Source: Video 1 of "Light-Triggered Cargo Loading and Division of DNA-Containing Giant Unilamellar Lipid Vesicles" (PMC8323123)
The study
The authors work with giant unilamellar vesicles (GUVs), cell-free lipid bilayer compartments used as synthetic cell models. They add Chlorin e6 (Ce6), a photosensitizer that inserts into the outer membrane leaflet and oxidises unsaturated lipids under light, and test how illumination affects the vesicles.

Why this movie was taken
It compares a GUV that is osmotically deflated (so it has excess membrane area) and has Ce6 with control vesicles. The controls described in the paper are deflated GUVs without Ce6, and GUVs with Ce6 but not deflated (iso-osmotic). The clips appear to be shown one after another, separated by text cards; their exact order is not stated. The membrane is DOPC labelled with 1% Rhodamine-PE (orange; excited at 561 nm), imaged by confocal microscopy. A 405 nm laser is used for illumination. A clock is printed at top left, probably min:s, and probably restarts with each clip. Scale bar 10 µm in the last clip.

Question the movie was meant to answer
Does the shape of a vesicle change during 405 nm illumination, and does this depend on deflation and on Ce6?

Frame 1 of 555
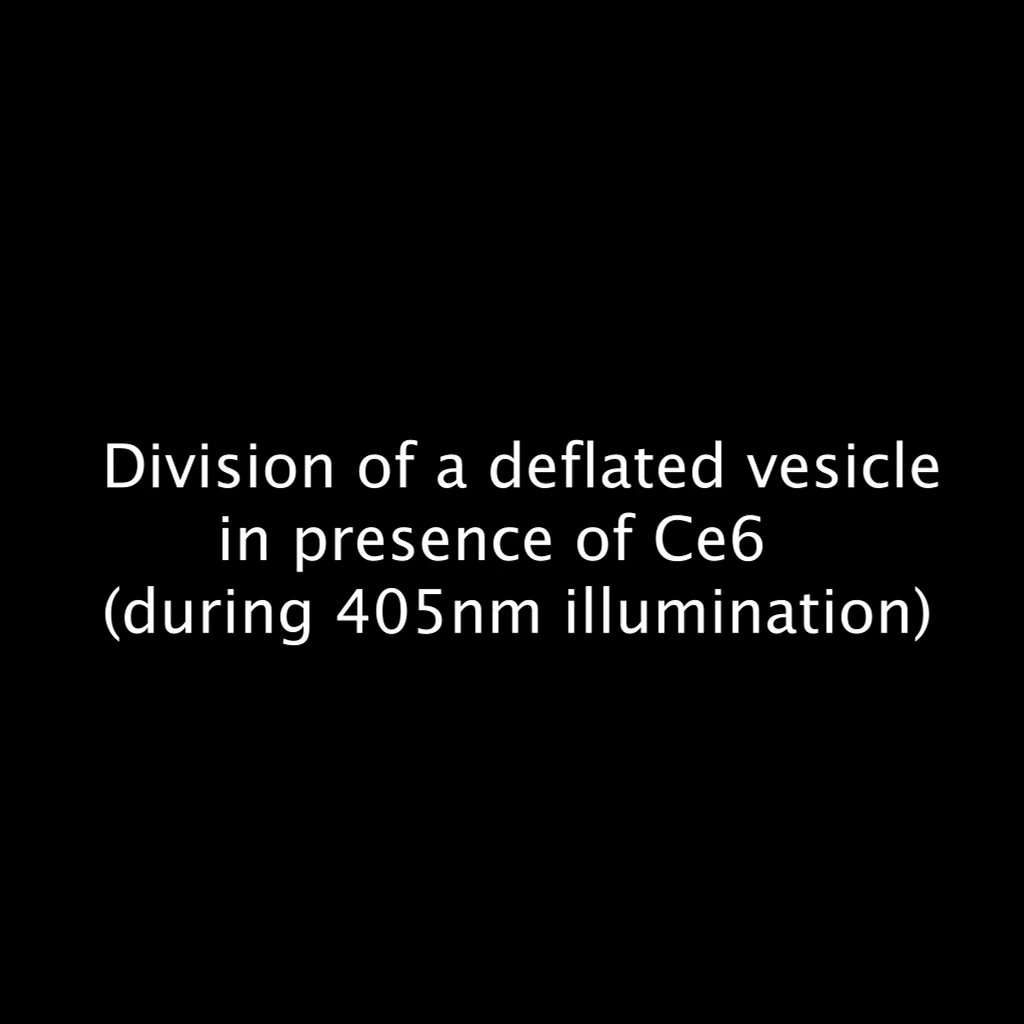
The system is a synthetic cell model with no proteins, cytoskeleton or energy supply: a closed DOPC bilayer around a water-filled lumen, outlined by 1% Rhodamine-PE. Its shape is set by membrane area, enclosed volume and any mismatch between the two leaflets. Water crosses the bilayer far more easily than solutes, so a hyperosmotic medium draws water out and leaves more membrane than a sphere needs. That spare area lets the vesicle deform without stretching, whereas a taut iso-osmotic sphere has almost none.

Ce6 supplies the second ingredient. It sits in the outer leaflet and absorbs strongly near 405 nm; the singlet oxygen it generates attacks the oleoyl double bonds of DOPC. In other work, the resulting lipid hydroperoxides take up more area per molecule. If the outer leaflet expands more than the inner one, the bilayer should favour outward curvature, which could drive budding and perhaps tighten a neck until it breaks. The experiment asks whether both spare area and Ce6 are needed for that.

No vesicle is visible yet. The card announces the deflated, Ce6-containing case during illumination and calls the outcome "division", a claim the coming frames must support, including whether any daughters truly separate or stay joined by a thin neck.

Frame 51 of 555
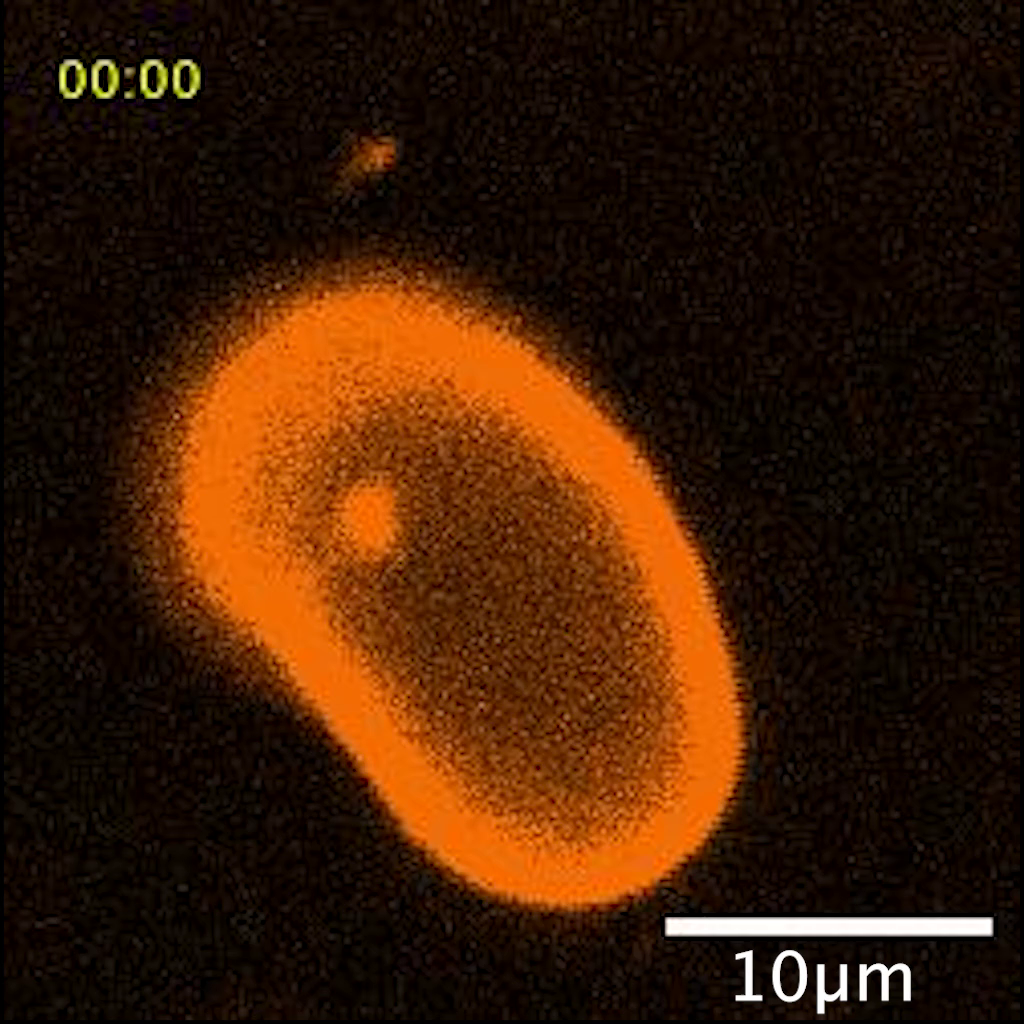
The vesicle starts out visibly deflated: it is a single elongated compartment, roughly 20 µm long and 12 µm across, with one flank flattened to slightly concave and the opposite flank convex. A taut vesicle would round up, so this shape shows that the bilayer has more area than its enclosed volume needs. If it were a simple prolate, the excess would be about 5% over a sphere, though a single optical section cannot settle that.

The Rhodamine-PE outline is continuous and there is no narrow neck, so division has not begun. The shallow indentation probably reflects the slack membrane bending and fluctuating at low tension, not the first sign of a light-driven constriction. The broader, hazier end probably curves out of the focal plane; the bilayer itself is only a few nanometres thick.

A labelled body about 2 µm across lies inside the outline, perhaps a trapped vesicle, lipid clump or inward bud. With the clock at 00:00, this is the baseline for any Ce6 effect.

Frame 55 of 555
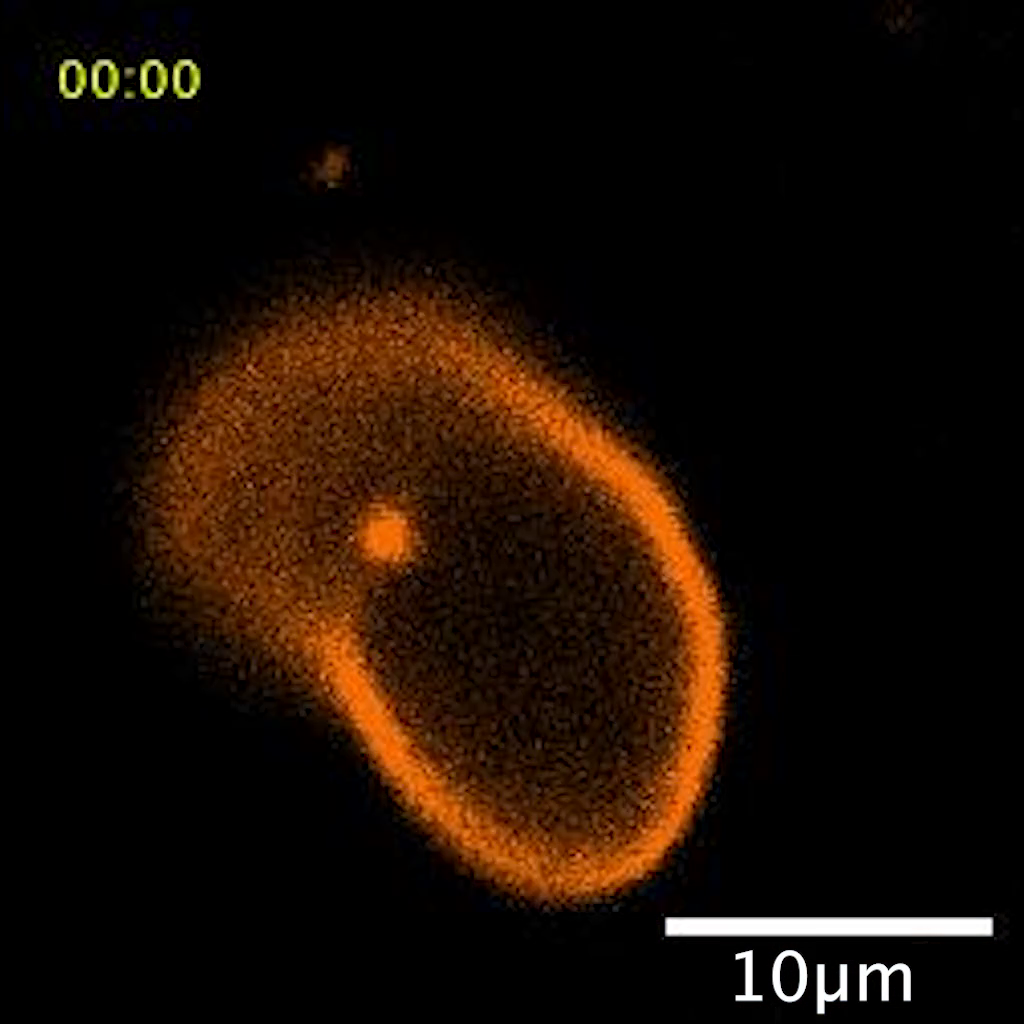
The slack bilayer is bending into an asymmetric, two-lobed outline while remaining one compartment. The flank that was already concave now meets the hazy lobe at a sharper angle, and the opposite flank has flattened, leaving a broad waist many micrometres wide rather than a neck. This contour has been sampled only once so far, with the clock still at 00:00, so nothing yet shows that it lasts. A low-tension membrane can bend or tilt this much on its own, so this could be a fluctuation or an early response to Ce6 oxidation.

Membrane and background dimmed together, so changed detection settings probably explain most of the drop in Rhodamine-PE signal; some bleaching cannot be excluded. The thinner outline follows from less saturation. It also supports the earlier reading that the hazy lobe lies out of the focal plane, so part of the apparent waist may come from tilt. The internal body shifted under 1 µm and remains distinct; whether it is attached to the membrane is still unclear.

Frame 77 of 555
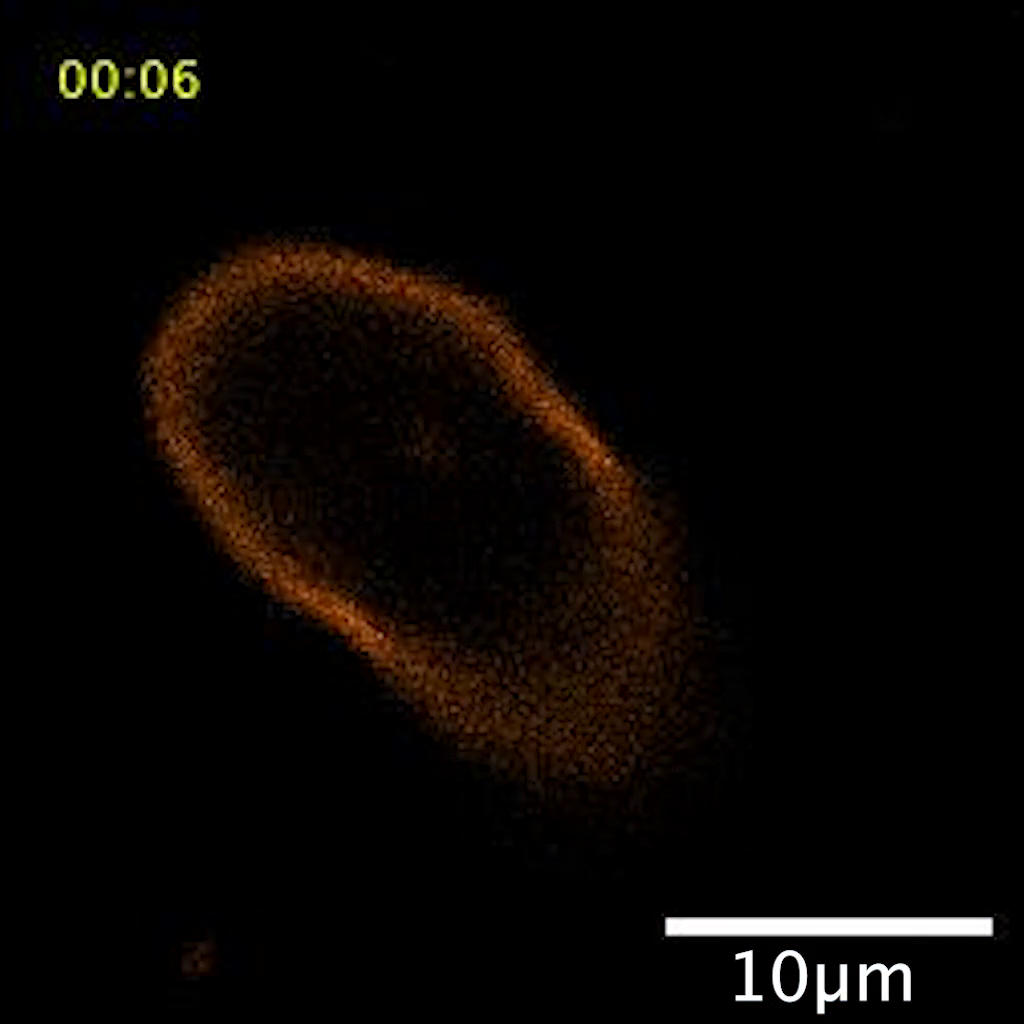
The deflated vesicle is spending its spare area on large, slow changes of shape and tilt, and it remains one compartment. Its two ends take turns in focus: one lobe was hazy at the start and again near 3 s, but by 6 s that end is sharp and the other is hazy. Such reversals mean the vesicle rocks, flexes out of plane, or crosses a shifting focus, so the sharp one-sided indentation near 3 s, which later opened out, was not a forming neck.

What is new at 6 s is slight inward curvature on both flanks, giving a shallow waist about 9 µm wide beside a lobe about 10 µm wide. Oxidation-driven expansion of the outer leaflet could favour this shape, but slack-membrane fluctuations could too; it must persist and tighten to count as a response. The internal body stays near mid-length, then nearly leaves the optical section.

Rhodamine-PE signal about halves over the first 2 s with the background already dark, then falls only slowly, so photobleaching probably contributes alongside any change in settings.

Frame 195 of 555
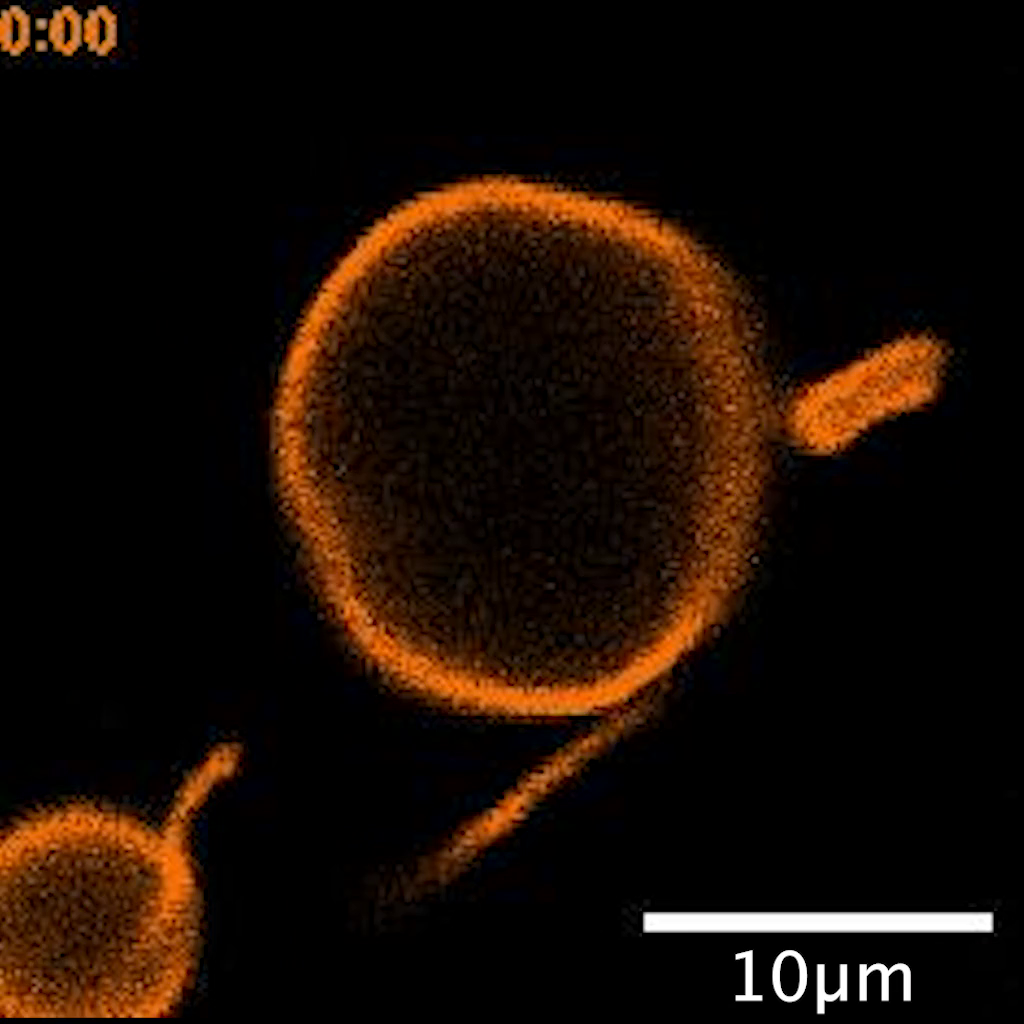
The Ce6-bearing vesicle has converted its spare area into two unequal, nearly spherical lobes. The waist, faint at 6 s, is clear on both sides by 7 s and then only tightens: about 7 µm across at 7 s, 6 µm at 10 s, 4 µm at 13 s, and no longer resolvable by 15 s. Steady closure over 8 s looks driven rather than random. The lobes, about 7.5 and 13 µm across, barely change through 21 s. Outer-leaflet expansion by oxidised DOPC would favour this budding. The bright contact, about 4–5 µm long once it forms, is probably two membranes side by side, but a sub-resolution neck could still connect them; scission is not shown.

Two such spheres need about 20% more area than one sphere of the same total volume, so my 5% baseline missed hidden membrane, or oxidation added area.

The deflated control without Ce6, before 405 nm light, is a rounded body about 14–15 µm across beside outward protrusions, one a thin tube roughly 9 µm long. Deflation alone can therefore probably store excess area in tubes. Its response to light is still untested.

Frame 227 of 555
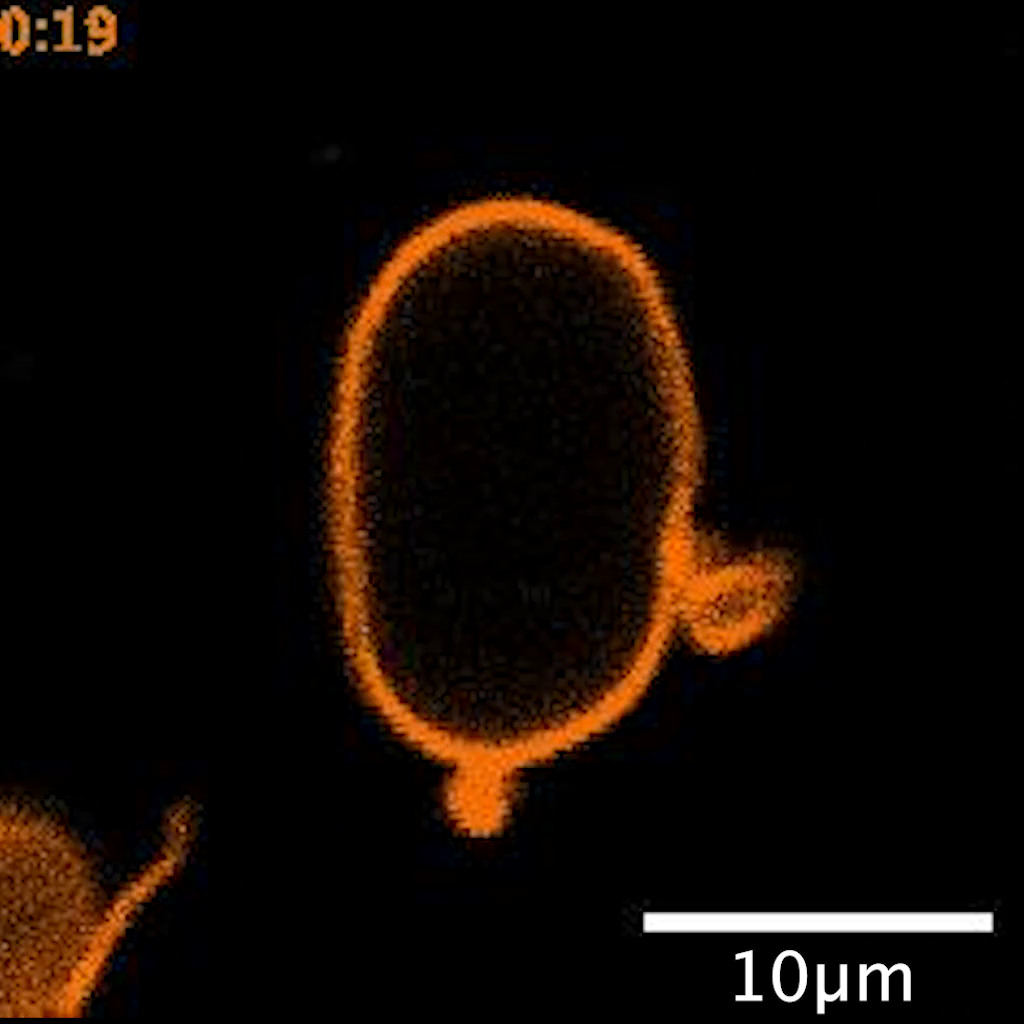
The deflated vesicle without Ce6 stays one compartment through 19 s, with no waist or neck in its body. The Ce6-bearing vesicle had already closed its waist beyond resolution by 15 s. This clip precedes 405 nm light, so it shows only what slack DOPC does on its own and cannot yet test whether light needs Ce6.

The body still changes greatly in section, from nearly round to about 16 by 10.5 µm, with most of the narrowing by 7 s. A prolate of that size would hold roughly 40% less volume than the initial round outline implies, too large a loss for so short a time without leakage. A flattened vesicle turning edge-on is more likely, and the hazy flank shifting sides supports tilting. The neighbour, now cut near its cap, also suggests axial motion.

The long tube looks about 5 µm long by 6–10 s, and by 12 s a short stub about 2 µm wide, brighter and much thicker than the tube, stands near its place. A thin tube swinging out of plane would shorten but not thicken, so its membrane has probably gathered into a compact bulb, by coiling or beading, perhaps returning some area to the body. The other protrusion appears as a small ring and is probably turning.

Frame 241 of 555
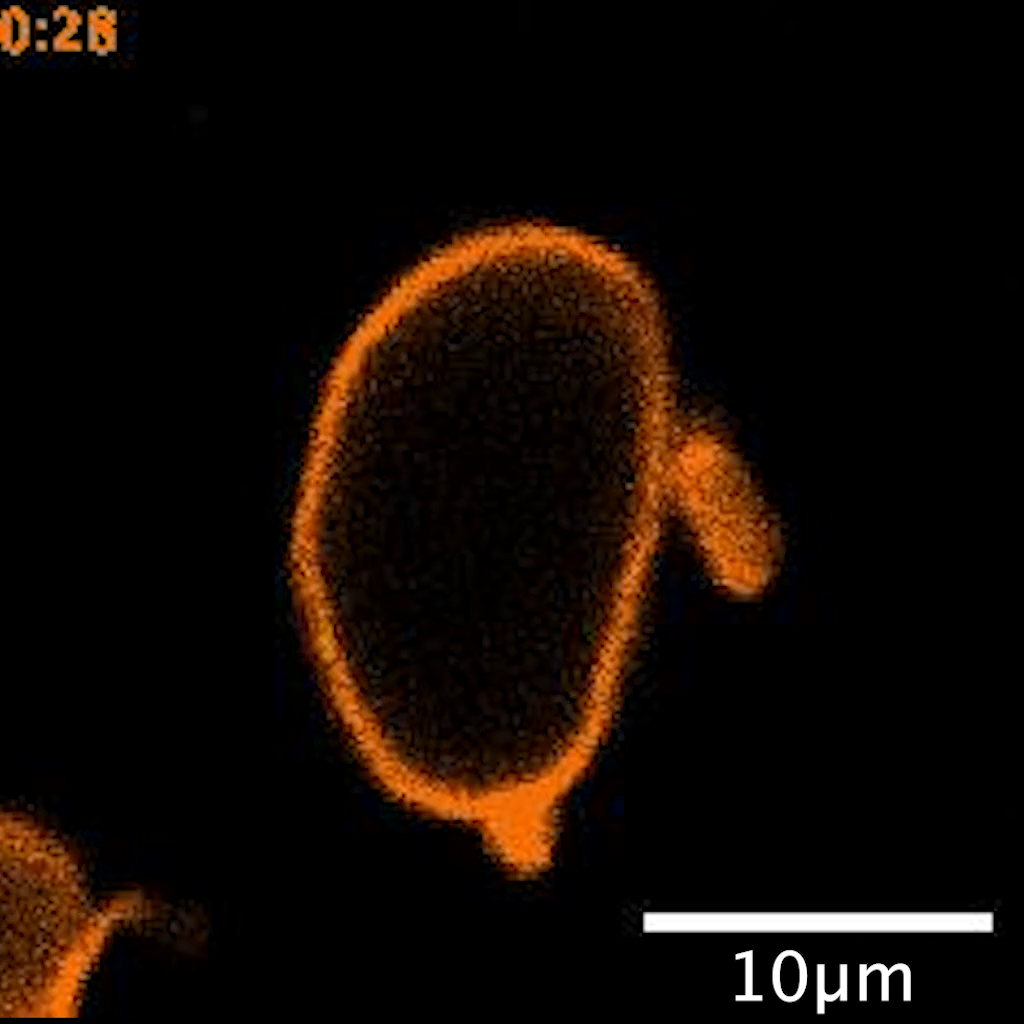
The deflated vesicle without Ce6 keeps fluctuating as one slack compartment through 28 s, still before any 405 nm light. Its body leans and tapers toward the stub-bearing end, and one flank straightens, but no waist forms. Low tension lets the bilayer bend this way without a sustained, directed curvature change. This is the background of spontaneous motion against which any light response must be judged.

The side protrusion is clearer now: it shows a resolvable lumen and a narrow link to the body at 21–25 s, so it is probably a small bud or wide tubule that existed before this interval. It swings until it appears about 4–5 µm long, its lumen hidden at 28 s, probably by a grazing section. The stub stays near 2 µm but shifts across the pole as its attachment drifts in the fluid bilayer or the body turns.

The neighbour's tube also swings and changes apparent length within seconds, as thin tubes do when they move through the section. The stub, in contrast, has not drawn out into a tube again since 12 s, so a lasting gathering of that tube's membrane into a bulb is the likelier reading for it.

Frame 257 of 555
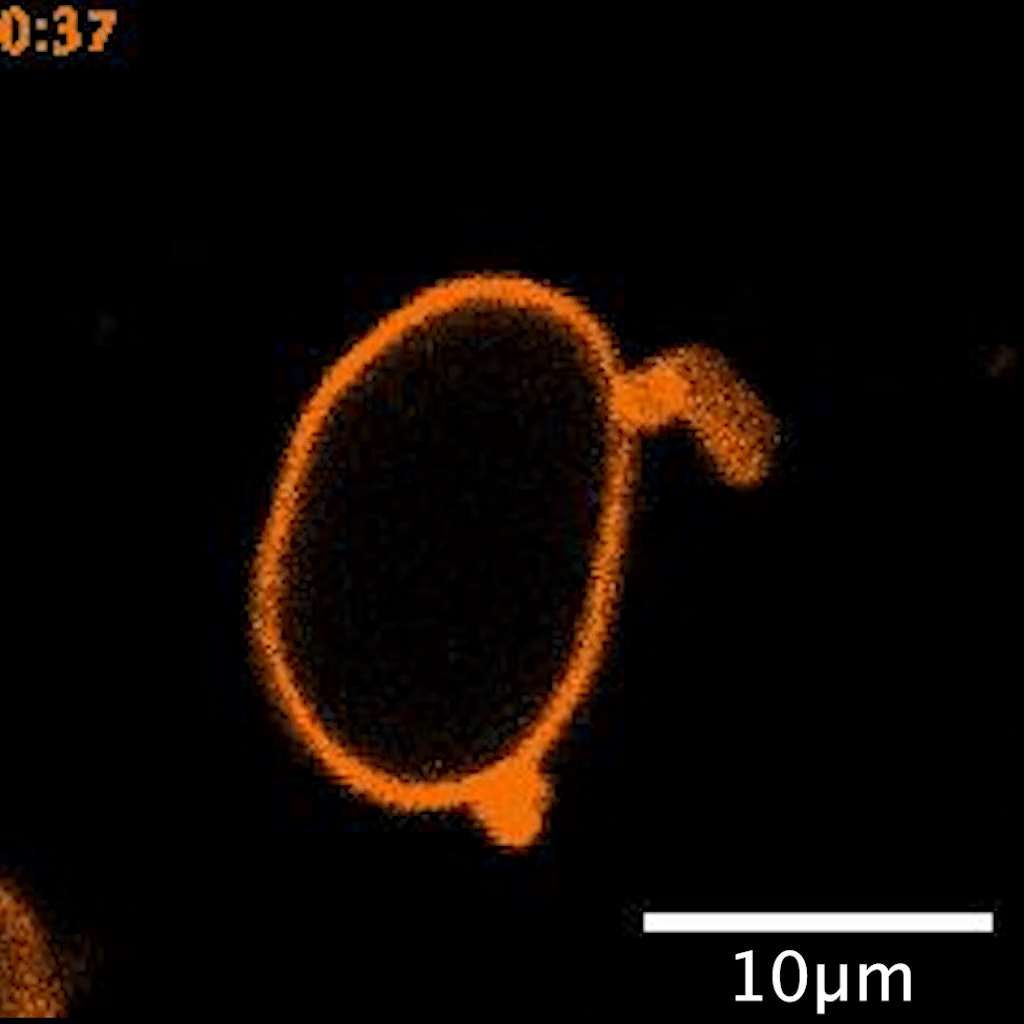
The deflated vesicle without Ce6 remains one slack compartment through 37 s, and its fluctuations still do not build into division. Its flanks do draw in at about 33 s, giving a broad, pear-like outline, but this waist is gone a second or two later. In the Ce6-bearing vesicle, a similar shallow waist tightened instead. Slack membrane alone can therefore start such a shape, and the difference may lie in a sustained push from the outer leaflet, though one vesicle per condition is thin evidence.

The side protrusion is now better described as a jointed or beaded tubule than a single bud: a compact segment about 2 µm long joins the body to a longer, wider one with a lumen visible at 33 s. The two segments swing and bend against each other while staying attached. Such persistent outward structures suggest some leaflet asymmetry even without Ce6, possibly left by preparation or deflation. The polar stub persists, and the neighbour's tube straightens, then leaves the section.

